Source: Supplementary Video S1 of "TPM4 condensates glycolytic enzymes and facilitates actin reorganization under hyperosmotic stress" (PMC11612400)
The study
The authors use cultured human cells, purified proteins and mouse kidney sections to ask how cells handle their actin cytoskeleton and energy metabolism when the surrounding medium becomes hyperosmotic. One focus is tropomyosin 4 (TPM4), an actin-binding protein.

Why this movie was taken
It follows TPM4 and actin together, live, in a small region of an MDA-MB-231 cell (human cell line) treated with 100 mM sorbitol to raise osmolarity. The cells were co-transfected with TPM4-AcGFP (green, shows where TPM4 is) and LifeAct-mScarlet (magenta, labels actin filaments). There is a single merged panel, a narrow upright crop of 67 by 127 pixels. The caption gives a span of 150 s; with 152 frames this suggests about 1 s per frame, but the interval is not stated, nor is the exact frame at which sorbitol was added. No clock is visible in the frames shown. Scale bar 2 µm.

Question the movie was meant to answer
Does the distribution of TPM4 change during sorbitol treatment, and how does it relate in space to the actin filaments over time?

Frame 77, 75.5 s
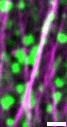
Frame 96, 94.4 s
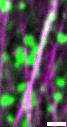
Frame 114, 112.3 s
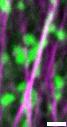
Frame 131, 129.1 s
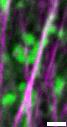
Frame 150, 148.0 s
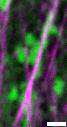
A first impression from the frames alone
A bead at the upper end of the TPM4 coat fades as a bulge grows about 1 µm lower on the same bundle. Seen: the rounded bead holds until about 100 s, dims by 106 s, and a side bulge appears over the same seconds and lasts to the end. A second thickening lies further down the same flank. Inference: TPM4 may flow along the filament surface as a liquid film, and the spaced swellings resemble early film instability on a fibre. Exchange through solution, or material arriving from another depth, remains possible.

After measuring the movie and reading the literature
Bulge on actin bundle, source not settled
Once in one movie, a lump of the protein TPM4 appears on the side of an actin bundle within about eight seconds as a bead higher up loses one flank, but a nearby droplet moves in and shrinks in the same seconds, so flow along the bundle is not shown.

When cells lose water, TPM4 gathers into droplets and coats actin bundles. The first reader saw a bead on one coat fade while a bulge grew lower down, and proposed flow along the filament and perhaps film instability. What would settle this, marked protein or z-stacks, is absent. This is one event on one bundle, and the other movie shows none (0 of 1).

The observation holds. The bead falls from 15.6k to 12.3k green units and the bulge rises from 5.0k to 11.4k by frame 112. The bead's right flank goes first, its partly clipped core later. Bleaching, lateral drift and a whole-field jump do not explain it: magenta moves at most 0.2 px, and change outside the event is ordinary (30th percentile) while inside it is at the 98th.

The flow reading is not supported, because a second candidate source was overlooked. A droplet about 1 µm away moves about 2 px left and 2 px up, a neck joins it to the bulge, and it shrinks. My best guess, about even odds, is contact and bridging between droplet and coat, with the bead flank retracting. That is inference, and several measurements go against it. By frames 108-113 the droplet has lost 2.7k, the bead 3.5k and the bulge gained 4.9k; most droplet loss follows the bulge's growth. The bulge is first brightest beside the bundle, and the droplet's inner edge does not fall until about 115. Onset order differs by method.

So flow from the bead stays possible, though no moving band is seen and a fast one could be missed. Local movement in depth is also open: a shoulder occupied the site at frames 22-48, and a droplet pair 5-6 µm away changed in the same seconds. Loss beside gain is common in this movie: 10 of 50 large changes have such a partner within 15 px.

Film instability is least likely. One swelling dates from frame 25, the bulge is one-sided, and spacings of 1.4-1.6 µm are half those expected for the apparent coat width, though blur weakens that test.

The paper reports wetting and fusion on actin; its figure of this field stops at 20 s, and the parts I read do not describe this event. The nearest paper opened describes TPX2 coats beading on microtubules. What remains new is one undescribed rearrangement of unsettled source.

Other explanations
1) Vertical movement of local structures through the focal plane (about 27%). For: shoulder at the same place earlier; a second pair 5-6 µm away changes in the same seconds (onset 104 and 105), and two other right-hand objects also shift up 1-2 px. Against: no unusual field-wide change (30th and 29th percentiles), sharpness constant. A whole-field focus jump is unlikely; a local tilt is not excluded by one plane.
2) TPM4 flow along the bundle from bead to bulge (about 15%). For: bead loss is 3.5k of a 4.9k bulge gain, so it could supply much of it; bead leads by 2-3 frames in the 20%/50% test. Against: no moving band on axis or flank; the flank between them darkens with the bead. A fast transfer across 1.4 µm could be missed at 1 s and this resolution, so flow is not shown rather than disproved.
3) Exchange through solution (about 6%). For: the droplet keeps shrinking after the bulge stops growing. Against: localised gain in about 8 s with a visible neck.
4) Plateau-Rayleigh film instability (about 2%). Against: three swellings only, one old, one beside a droplet, one-sided; spacing 1.4-1.6 µm against about 3.1 µm expected for an apparent radius of 0.35 µm, below the classical cutoff of about 2.2 µm (established theory). Blur inflates the radius, so the test is weak.
5) Bleaching, in-plane drift or codec: excluded for the bulge (local gain); general green decline contributes to bead fading after about 130.

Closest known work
Nearest opened: PMC6959270 (passages): purified TPX2 coats microtubules uniformly, then beads up into condensates that fuse, 'potentially' Rayleigh instability. Same: a protein film on a filament becoming uneven. Differs: TPX2/microtubule in vitro, against one bulge on an actin bundle in a cell beside a droplet.
PMC11612400 (opened): same movie; wetting and fusion.
PMC13308056 (opened in parts): liquid bridges between microtubules in vitro; like the neck only in kind.
PMC4490368 (opened in parts): spacing law on a fibre.
PMC8865447, Setru et al. 2021 (could not be opened; title seen): hydrodynamic instability forming droplets on microtubules; probably closest to the film idea, unchecked.
PMC9106579 (not opened; abstract opening): adhesion of stress granules to microtubules.
Left as new: only a single undescribed bead-loss/bulge-gain/neck event for TPM4 on actin.

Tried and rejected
Whole-field focus jump: not supported. Drift and bleaching: rejected for the bulge. Intensity budget as proof of source: rejected; my first, blob-based balance did not survive non-overlapping boxes. Onset order: two methods disagree, so not used. Moving band: none, but no positive control of a visible flow was available for that kymograph, so this absence is weak. Coincidence: of 50 large local changes in the main movie, 4, 10 and 14 have an opposite-sign partner within 10, 15 and 20 px; in S2, at a lower threshold, 19, 21 and 24 of 34. A check printed '15 px' but used 20. Pairing of a loss and a gain is thus not rare. Spacing test: unfavourable to film instability but blur-limited.

